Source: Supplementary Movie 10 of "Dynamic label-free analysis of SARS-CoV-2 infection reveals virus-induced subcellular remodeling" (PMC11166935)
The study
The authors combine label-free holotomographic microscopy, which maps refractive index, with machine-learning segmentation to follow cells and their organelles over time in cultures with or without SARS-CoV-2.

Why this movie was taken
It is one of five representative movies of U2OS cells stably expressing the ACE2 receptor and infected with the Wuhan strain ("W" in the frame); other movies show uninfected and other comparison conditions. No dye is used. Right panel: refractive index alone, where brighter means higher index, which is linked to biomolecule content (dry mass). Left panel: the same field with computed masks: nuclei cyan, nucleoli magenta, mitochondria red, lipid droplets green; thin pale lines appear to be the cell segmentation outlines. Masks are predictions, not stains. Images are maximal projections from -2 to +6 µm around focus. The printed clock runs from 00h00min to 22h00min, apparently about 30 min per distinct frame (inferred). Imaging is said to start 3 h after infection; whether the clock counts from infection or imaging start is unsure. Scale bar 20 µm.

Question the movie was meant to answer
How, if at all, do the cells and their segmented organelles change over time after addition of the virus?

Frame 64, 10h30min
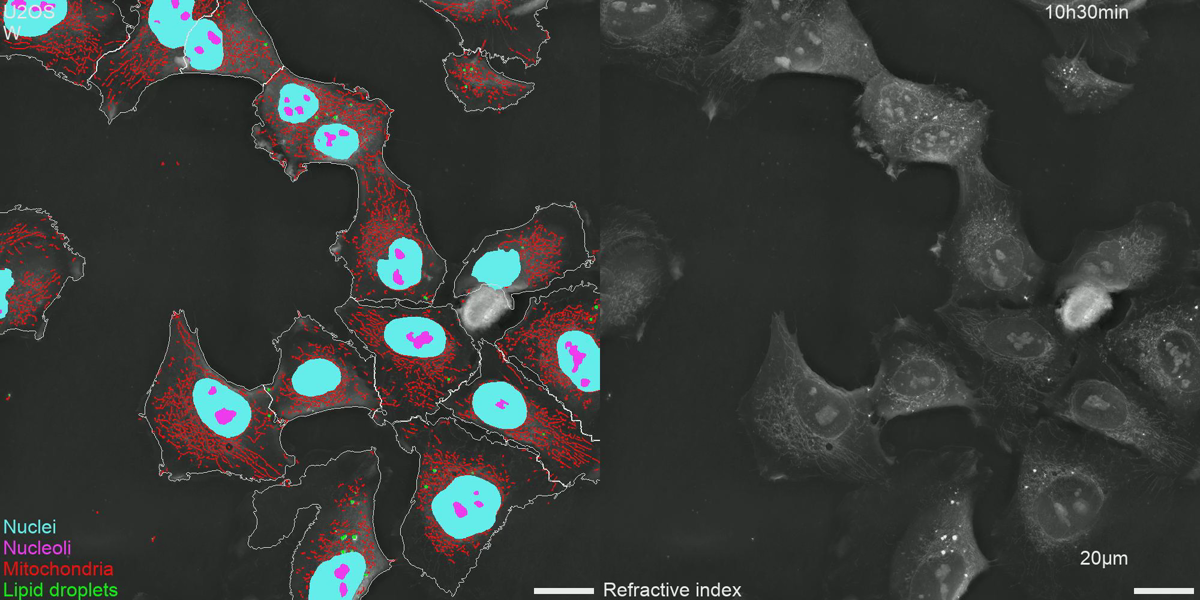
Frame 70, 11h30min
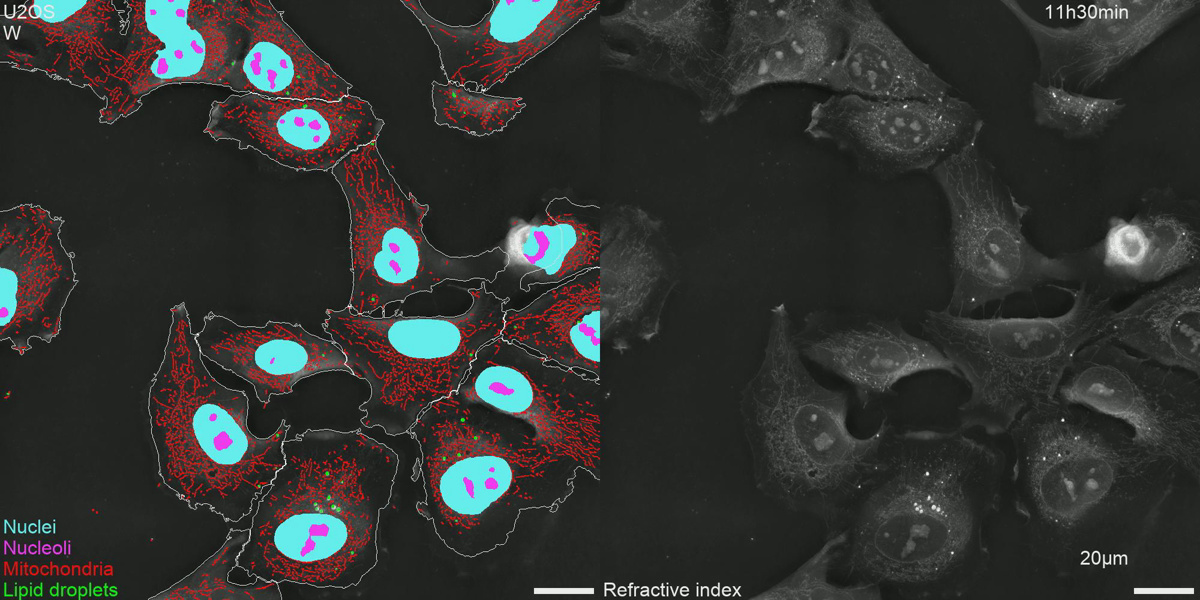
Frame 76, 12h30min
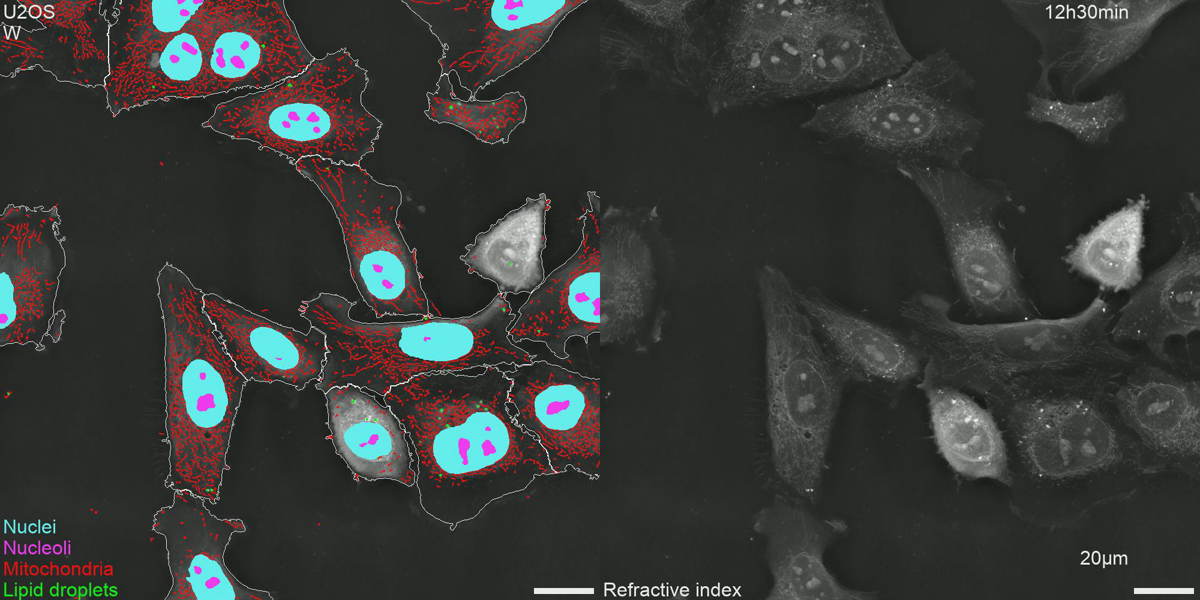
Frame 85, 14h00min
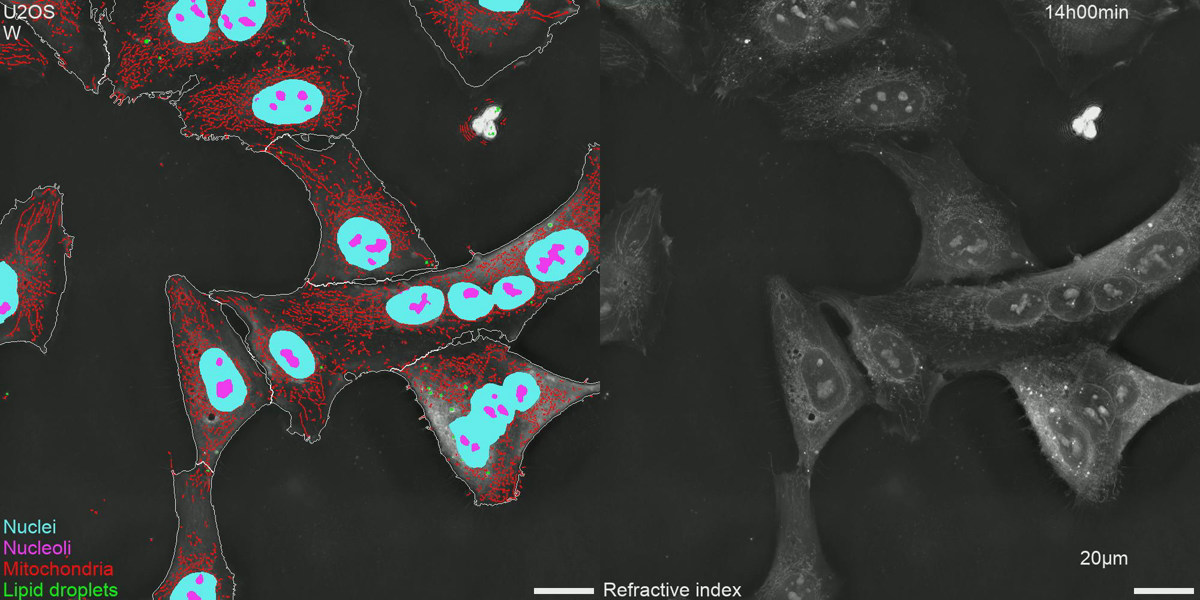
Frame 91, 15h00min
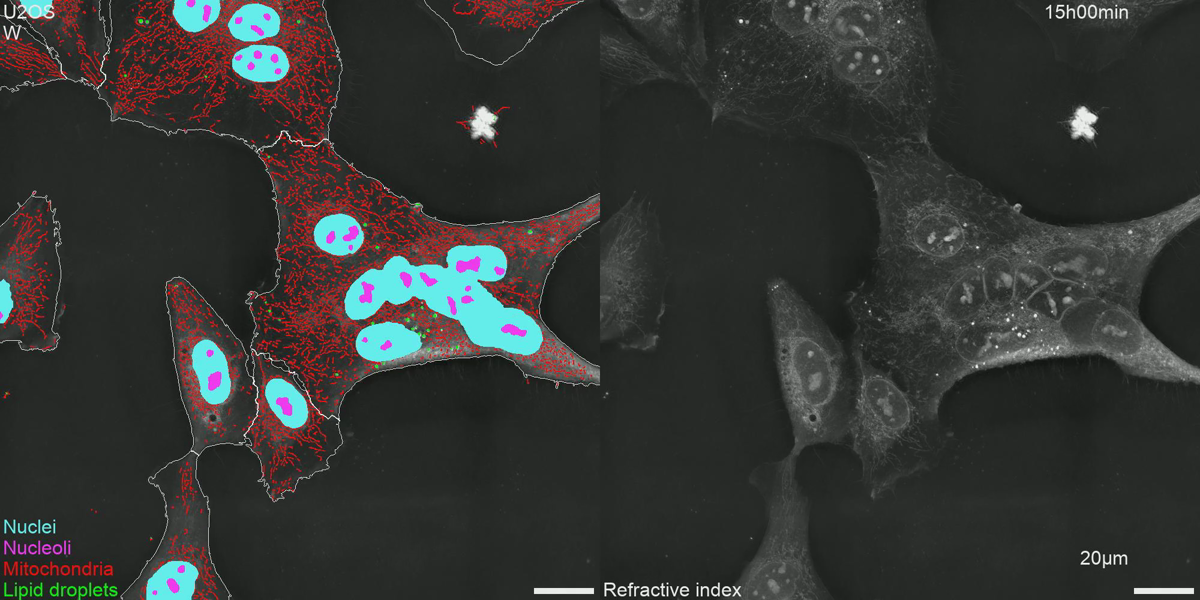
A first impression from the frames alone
Fusion switches on abruptly after about 12 h of reversible contact. Frames: the same neighbours touched, overlapped and parted until about 11h30. Candidate pairs appeared at 12h00, a four-nucleus band at 13h30-14h00 and eight nuclei in one outline at 15h00. Contact was available long before, so contact is not the limiting step. Knowledge: surface spike binding ACE2 can fuse cells. Inference: fusion may need a threshold of surface spike, or a few cells may become fusogenic and then convert neighbours in a cascade. The notes give the timing but do not separate these two models.

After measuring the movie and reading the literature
Cell fusion starts late, at different times
In this infected field cells touch for about eleven hours without lasting fusion and then merge within a few hours, but fusion starts anywhere from about 5 to 18 hours in five infected fields, so there is no general 12-hour switch, and the delay is what is expected if infected cells must first make viral spike, which was not imaged.

Cells carrying ACE2 can be fused by a neighbour that displays viral spike. The first reader saw cells in this infected field touch and part for hours, then merge quickly, and proposed that fusion switches on abruptly after about 12 h. Spike and infection were not imaged, so the mechanism is untested here.

The sequence is real in this one field. The unmasked refractive index shows separate cells early on, including a left-hand pair that overlap at 9h30 and separate by 11h. A double-nucleus body is clear at 12h00, a row of four nuclei at 13h30-14h00, and one body with about eight nuclei at 15h00. A second centre at top left begins at about 11h30-12h00. There is no splice in this stretch.

I counted nuclei per outline and scored contacts automatically. Single cells made 0 mergers with each other in about 103 contact-hours before 12 h; afterwards 9 mergers of all kinds were scored in about 34 contact-hours, and one had been scored at 11 h. Seven of the ten fall within 13.5-16.5 h. A constant chance of fusion per contact describes this field poorly. In one uninfected movie, about 898 contact-hours gave 2 apparent two-cell joins and never more than three nuclei in an outline.

The '12 h' is not general. Outlines with four or more nuclei first appear at about 5 h in Movie 11, 12 h in Movie 8 (sampled every 2 h), 14 h in Movie 9 and 18 h in Movie 12 (images). Dose per movie is not given, so a shared threshold shifted by dose remains possible.

Do existing syncytia recruit faster? In 10 of 14 four-hour windows before 24 h, contacts with a body of three or more nuclei merged more often per contact-hour than single-single contacts; in 4 they did not, including both scored windows of Movie 12. Scattered founders followed by recruitment is favoured, not proven. Most single-single pairs may contain no infected cell, and syncytia have longer borders. A partner outside the frame may have started the right-hand band.

The paper already reports syncytia from 10 h after infection and attributes them to spike. Imaging began 3 h after infection, so Movie 11's syncytium is at 5 or 8 h, slightly earlier than stated. Figs 3 and 4 show no fusion rate; Figs 1 and 7 were not opened. In published U2OS co-cultures with spike already present, fusion often follows contact within minutes and syncytia grow stepwise. The delay is therefore ordinary; only the rough contact count and onset spread are added.

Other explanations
A. Field-wide threshold reached together at about 12 h: against it, onset at 5, 14 and 18 h in three other fields and unfused neighbours within a field. For it, two centres in the main field start within about 1-2 h. Different virus dose per movie could shift a common threshold; dose is not given. About 15-20%, and may coexist with recruitment.
B. A syncytium is intrinsically more fusogenic per contact than an infected single cell: 10 of 14 windows fit, 4 do not; confounded by unknown infection of single cells and by longer syncytium borders. About 10%.
C. An off-field partner seeded the right-hand band: the upper-right body leaves at 12h30-13h and re-enters joined at 13h30. About 30% for that event; does not explain the top-left centre.
D. Overlap or outline error: explains some early two-nucleus outlines; not the clustered nuclei after 13h30, which persist to 22 h. Under 3%.
E. Crowding or failed cytokinesis: 2 joins in about 898 uninfected contact-hours argue against it. Under 3%.

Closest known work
Nearest opened: PMC11166935 (source): same cells, virus and movies; syncytia from 10 h pi; no contact scoring found.
PMC8104966 (opened in passages): U2OS cells stably expressing spike or ACE2; contact forms synapses almost at once, fusion often within minutes but frequently later; large syncytia grow by successive fusions. Same: U2OS, ACE2, stepwise growth. Different: no live virus, so no infection lag.
PMC10507024 (opened in passages): times the steps from contact to pore in spike/ACE2 co-culture; heparan sulfate promotes pore formation. Different: transfected cells.
Listing only: PMC5823155 (HIV Env fusion, quantitative), PMC10990222 (syncytia kinetics in Calu-3). Buchrieser 2020 was seen only as a reference.
Left as new: only a rough count of contact-hours without fusion before onset, and the onset spread over five fields; both are descriptive.

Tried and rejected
First outline segmentation leaked and merged most of the field even at time zero; discarded and rebuilt with gap closing, checked by eye on six frames. Movie 9 after 24 h is left out of the 14-window count because faint outlines flicker and produce simultaneous 1+1 events; there 1 window goes against recruitment (24-28 h) and 2 go for it (14/27 versus 4/26; 5/17 versus 0/13). No significance test: events within one syncytium are not independent. Not run: border-length correction of contacts, movies of Omicron and Syncytin-1, six further mock movies. A single general 12 h switch was rejected by Movies 9, 11 and 12.

